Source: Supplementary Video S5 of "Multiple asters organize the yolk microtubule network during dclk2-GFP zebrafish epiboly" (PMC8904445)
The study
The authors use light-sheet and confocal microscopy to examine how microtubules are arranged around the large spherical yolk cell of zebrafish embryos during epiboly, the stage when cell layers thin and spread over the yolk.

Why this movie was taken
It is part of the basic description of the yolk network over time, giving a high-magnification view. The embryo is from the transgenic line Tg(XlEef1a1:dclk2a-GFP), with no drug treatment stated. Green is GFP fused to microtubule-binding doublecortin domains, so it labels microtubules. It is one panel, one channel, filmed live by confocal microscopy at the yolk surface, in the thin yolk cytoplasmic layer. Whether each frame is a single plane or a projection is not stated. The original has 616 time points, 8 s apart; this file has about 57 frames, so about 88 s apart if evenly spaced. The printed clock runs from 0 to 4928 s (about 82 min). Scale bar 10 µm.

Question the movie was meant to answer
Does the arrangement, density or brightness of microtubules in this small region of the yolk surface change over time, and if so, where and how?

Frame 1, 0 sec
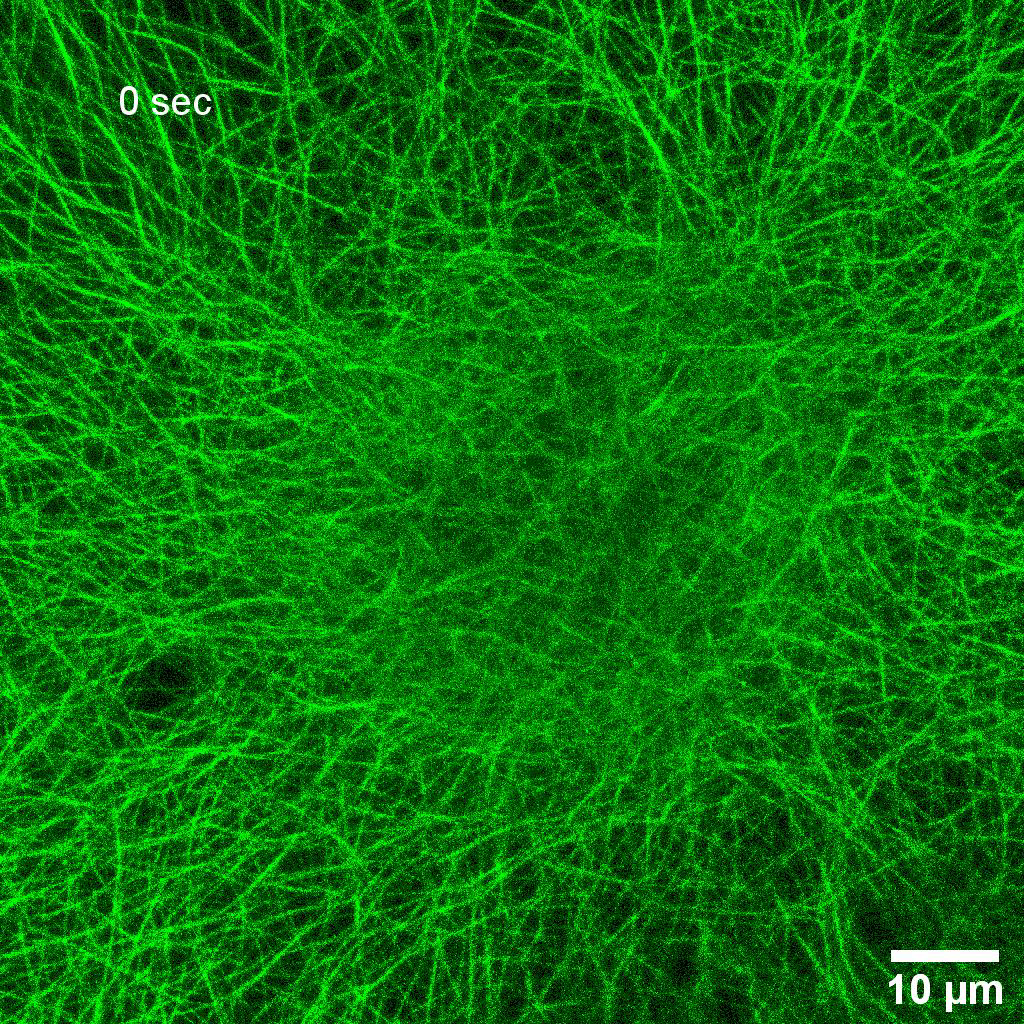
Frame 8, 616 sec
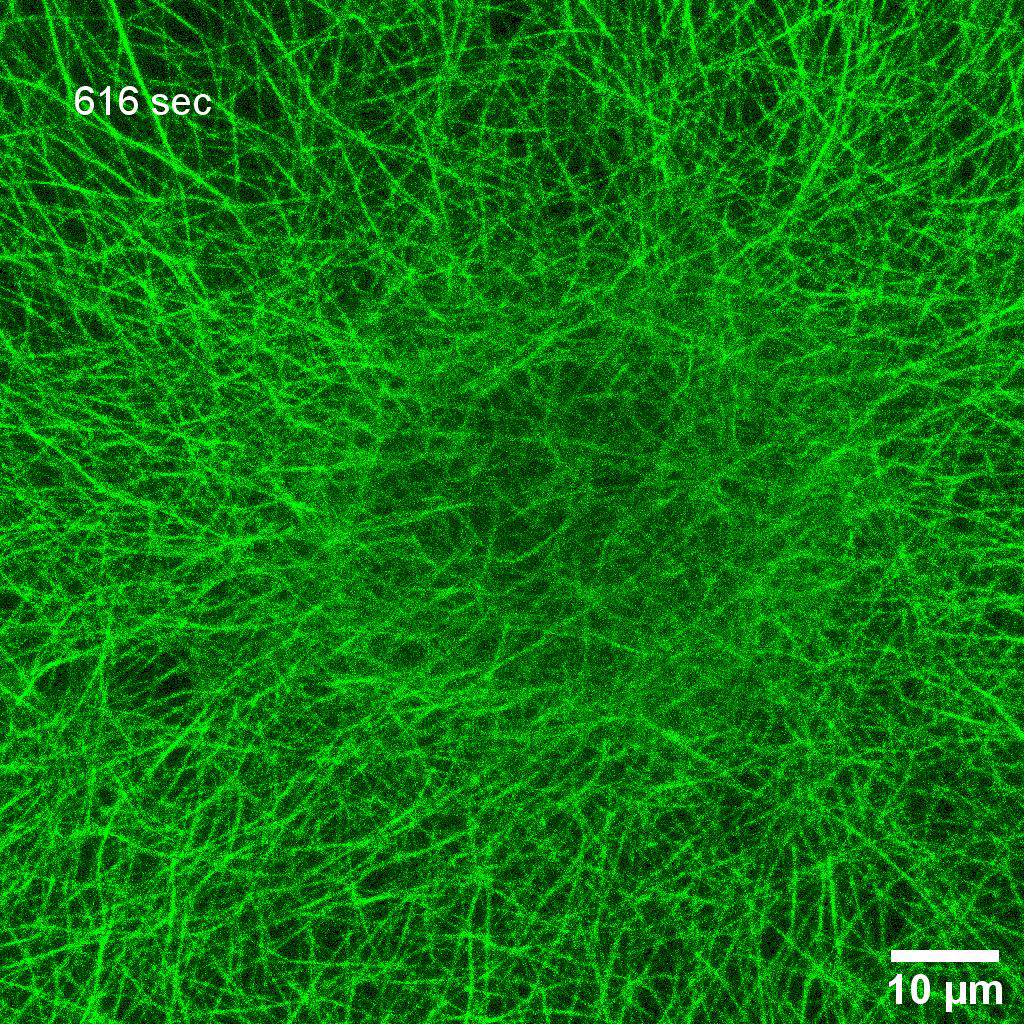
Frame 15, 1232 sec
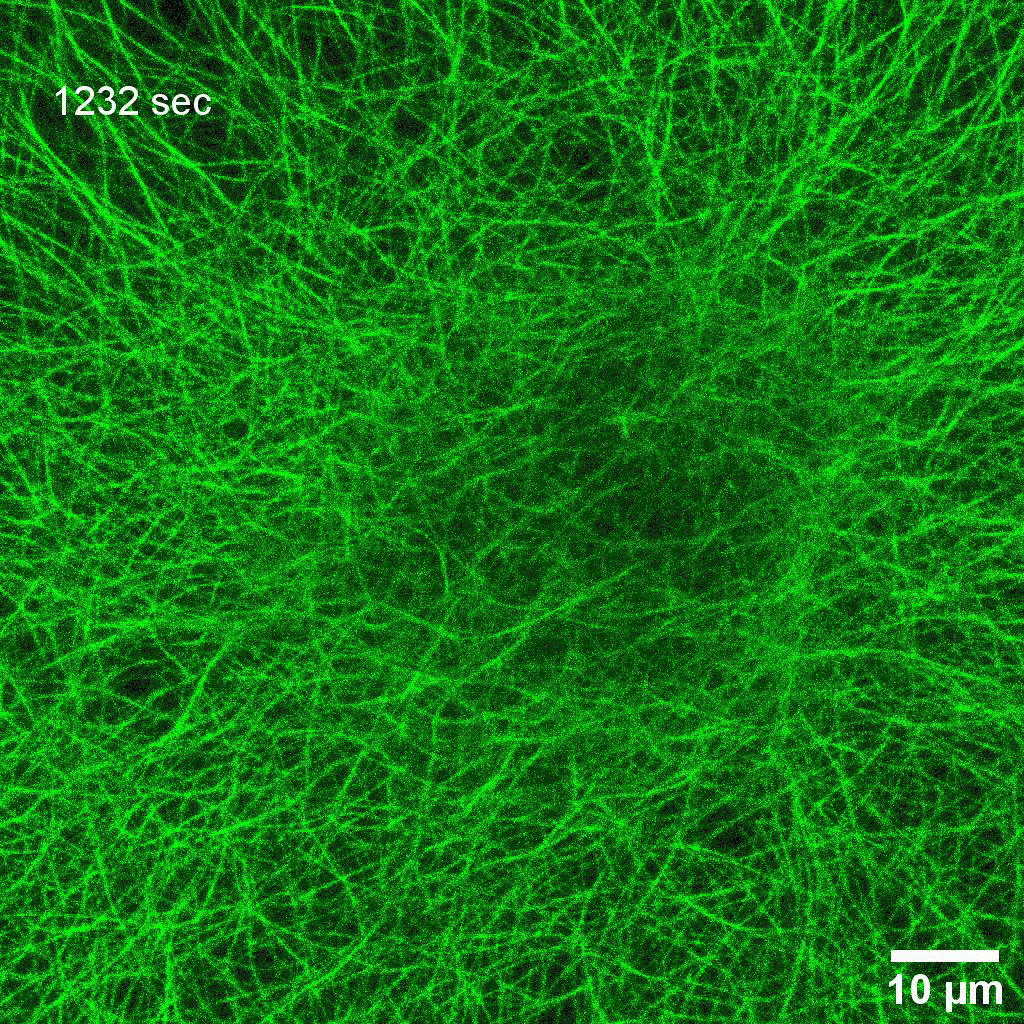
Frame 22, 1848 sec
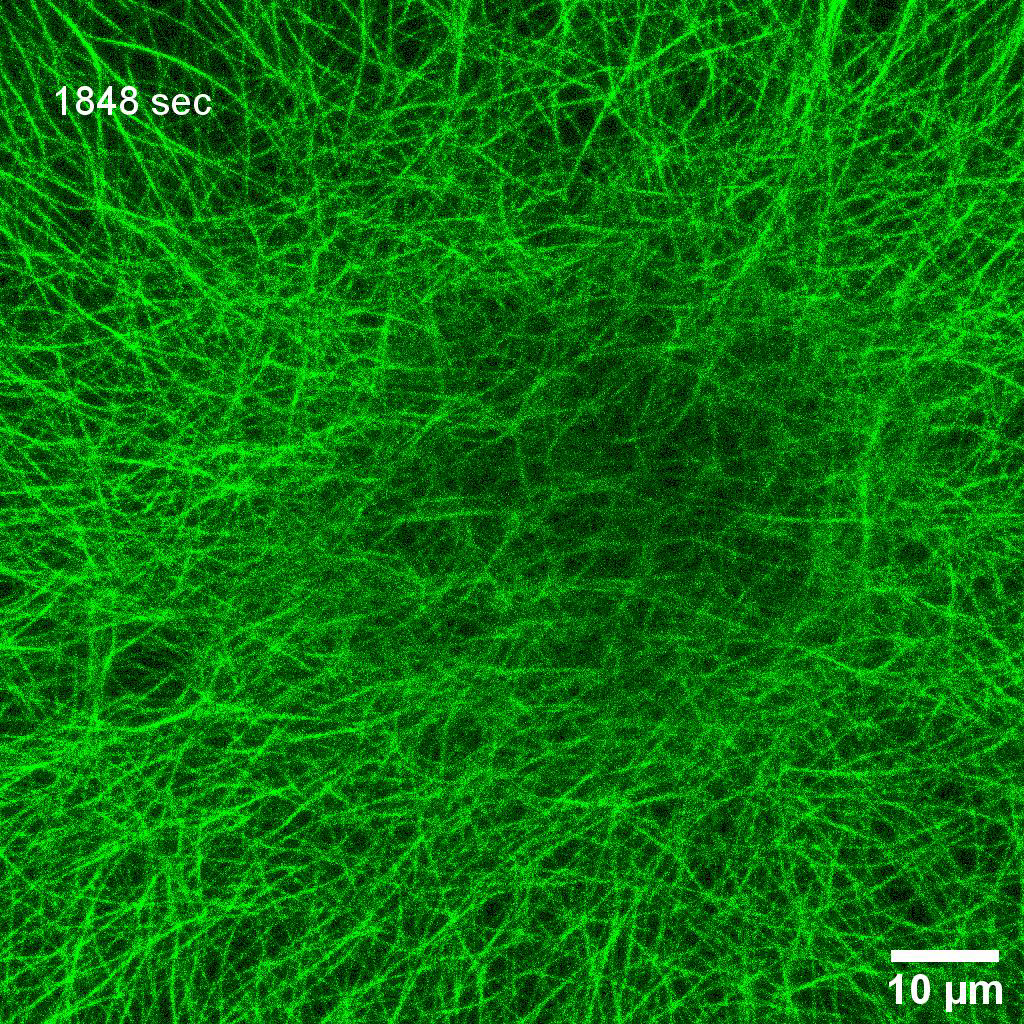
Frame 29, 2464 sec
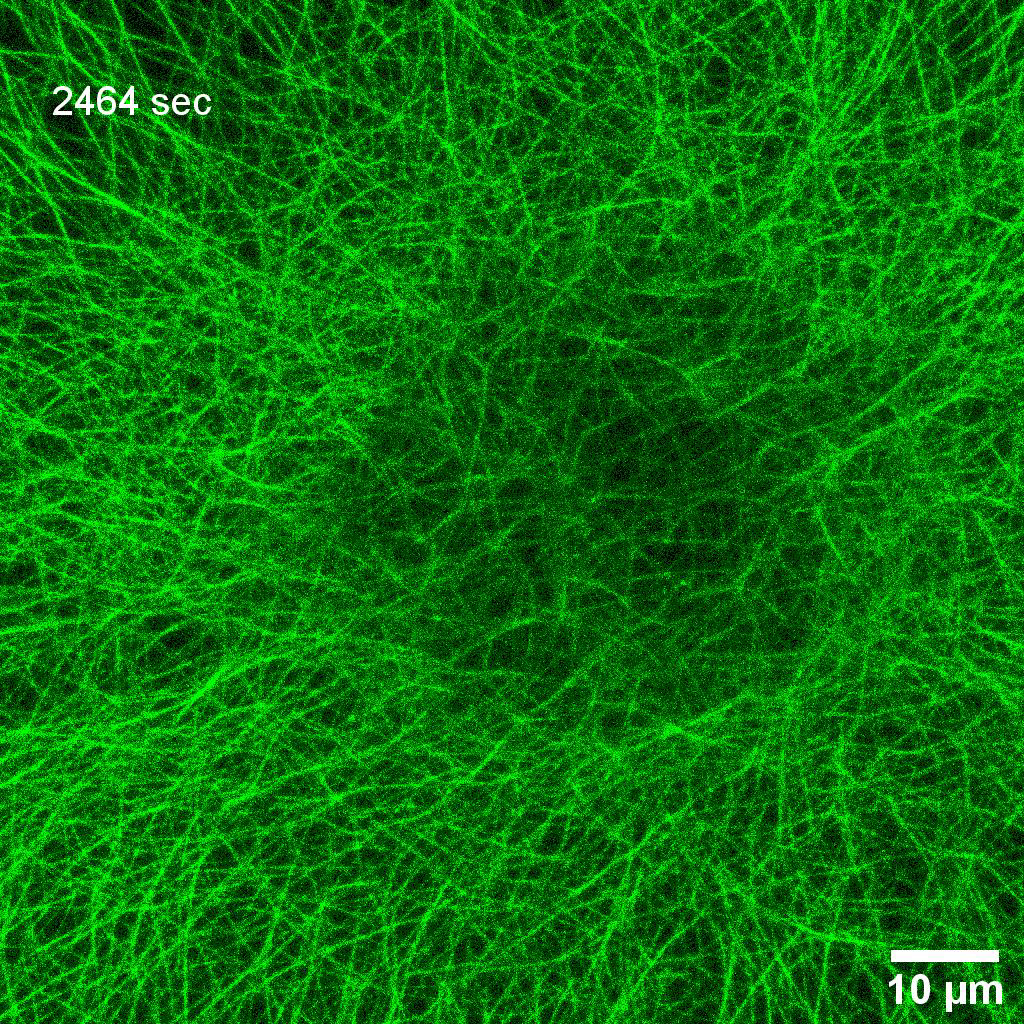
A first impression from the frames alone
A finer, hazier microtubule domain at 0 s roughly prefigures the footprint of the later sparse patch. Seen: before any clear dim patch exists, the middle already holds a fine, poorly resolved mesh. By eye it spans roughly 40 to 45 µm, much wider than the 23 µm dim spot of 1232 s and close to the patch at 3080 s. Sharp, thick filaments stop or lose contrast near its edge from the first frame. Inference: the cell may have set up a distinct cortical domain, such as an already shallow pit, a thicker cytoplasmic layer or a zone poor in bundles, which later darkens from within. The patch would then be filling a preset domain before growing beyond it. The notes record the early haze but do not link its extent to the later border.

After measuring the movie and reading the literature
Hazy microtubule patch foretells where an aster forms
In one filmed zebrafish yolk, the place and approximate size of a later dark microtubule pit were already marked about 50 minutes earlier by a hazy, low-contrast patch, which the authors themselves described as the "dense central circle" preceding an aster.

Three limits come first. This is one patch in one embryo. The decisive depth test, a z-stack of the same site at 0 s, cannot be run. And a test for inflow centred on the patch came out against it.

The movie shows the birth of a yolk-layer microtubule aster in a dclk2-GFP embryo. Does the hazy middle at 0 s foretell the later sparse patch? In this 1 of 1 patch it does, in approximate position and size. At the start filament contrast in the middle is 0.62 of that outside, although brightness is 0.94; gaps are filled and peaks lowered. The hazy domain is about 47-49 µm (40-52 by threshold), while the dim spot inside it is about 24 µm and 6% darker. The dim spot widens to about 44 µm by 3080 s and 52 µm at the end. The early outline overlaps the 3080 s patch with IoU 0.76 against 0.36 for shifted outlines (p=0.018), but p is below 0.05 at only four of seven times, and a second outline gives 0.052 at 3080 s. Drift correction raises the 3080 s overlap and lowers the late one. Outline shape predicts nothing: rotations and a disc do as well or better. The mesh is lower in contrast, not finer.

The best reading is an aster primordium already in progress, a thick disordered layer, not a preset fence. Thickness in this movie is inferred. In another aster (Video S4, 1 of 1) the layer is wider than elsewhere at 15-30 min (11-13 vs 7-8 px) while the projected core stays as bright as its ring; it falls to 0.67 by 60 min. Texture there does not lead, and early positions are extrapolated.

The surrounding network converges in 56 of 56 frame pairs, but the best centre lies about 14 µm away and a patch-centred sink fits no better than uniform contraction. I therefore make no link between inflow and aster. The cause of haze, dimming and convergence is untested.

The nearest paper is the source. It states that a dense central circle of disorganised microtubules precedes the aster, loses density and becomes a depression; Fig. 3E-G are this movie. Fig. 4 shows only aster positions. What is left is measurement: footprint overlap in one patch and thickening before dimming in one aster. The observation is real, but in the source paper.

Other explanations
1. One continuous process, texture being the earlier readout, not a preset template that is later filled. Fits everything; overlaps the best explanation, about 70%.
2. Field-centred or spherical-cap focus effect. For: domain near the field centre, plane or projection unstated, somewhat larger loss at fine scales, and the network convergence fits the field centre better than the patch. Against: S4 and the paper's sections show real pits, sharp late border, sharp filaments out to the corners. About 15% as main cause; some depth contribution is likely.
3. Bleaching or saturation: outside median 113 to 105, core 111 to 46; saturation at most 0.17%. Under 3%.
4. Any centred blob overlaps: partly true. Approximate position and size are predicted, outline shape is not.
5. Network convergence as true contraction, filaments tilting, or slow focus/surface change: cannot be separated without z-data.

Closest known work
PMC8904445 (source, opened): nearest. Same movie and same sequence in words and Fig. 3E-G. Left as new: only numbers, i.e. footprint overlap in one patch, and thickening before dimming in one aster (its raw images are in Video S4). PMC4764552 (opened; Insight on Foster et al. 2015, itself not opened): frog-extract networks form asters and contract through dynein; in vitro, no cortical domain. PMC12132318 (keyword passages): bundled yolk microtubules in dchs mutants; no YCL asters in those passages. PMC12912265 (keyword passages): Camsap2a and yolk actomyosin; no such asters in those passages. PMC12516129 and PMC10284390: abstract openings only; asters in frog extract and zebrafish oocytes.

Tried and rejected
Inflow towards the patch: convergence is real (56 of 56) but a patch-centred sink fits no better than uniform contraction. Finer mesh: not supported. Outline shape: rotations and discs do as well or better. Orientation coherence: no clear border. Texture lead in S4: absent at that resolution. Drift-corrected outline: better to frame 36, worse after. Growth beyond the early edge: threshold dependent. First S4 core search and surface fit failed; dent values for S4 frames 1, 2, 5 in a check are failed fits and unused, widths there replaced by tracked-row widths.

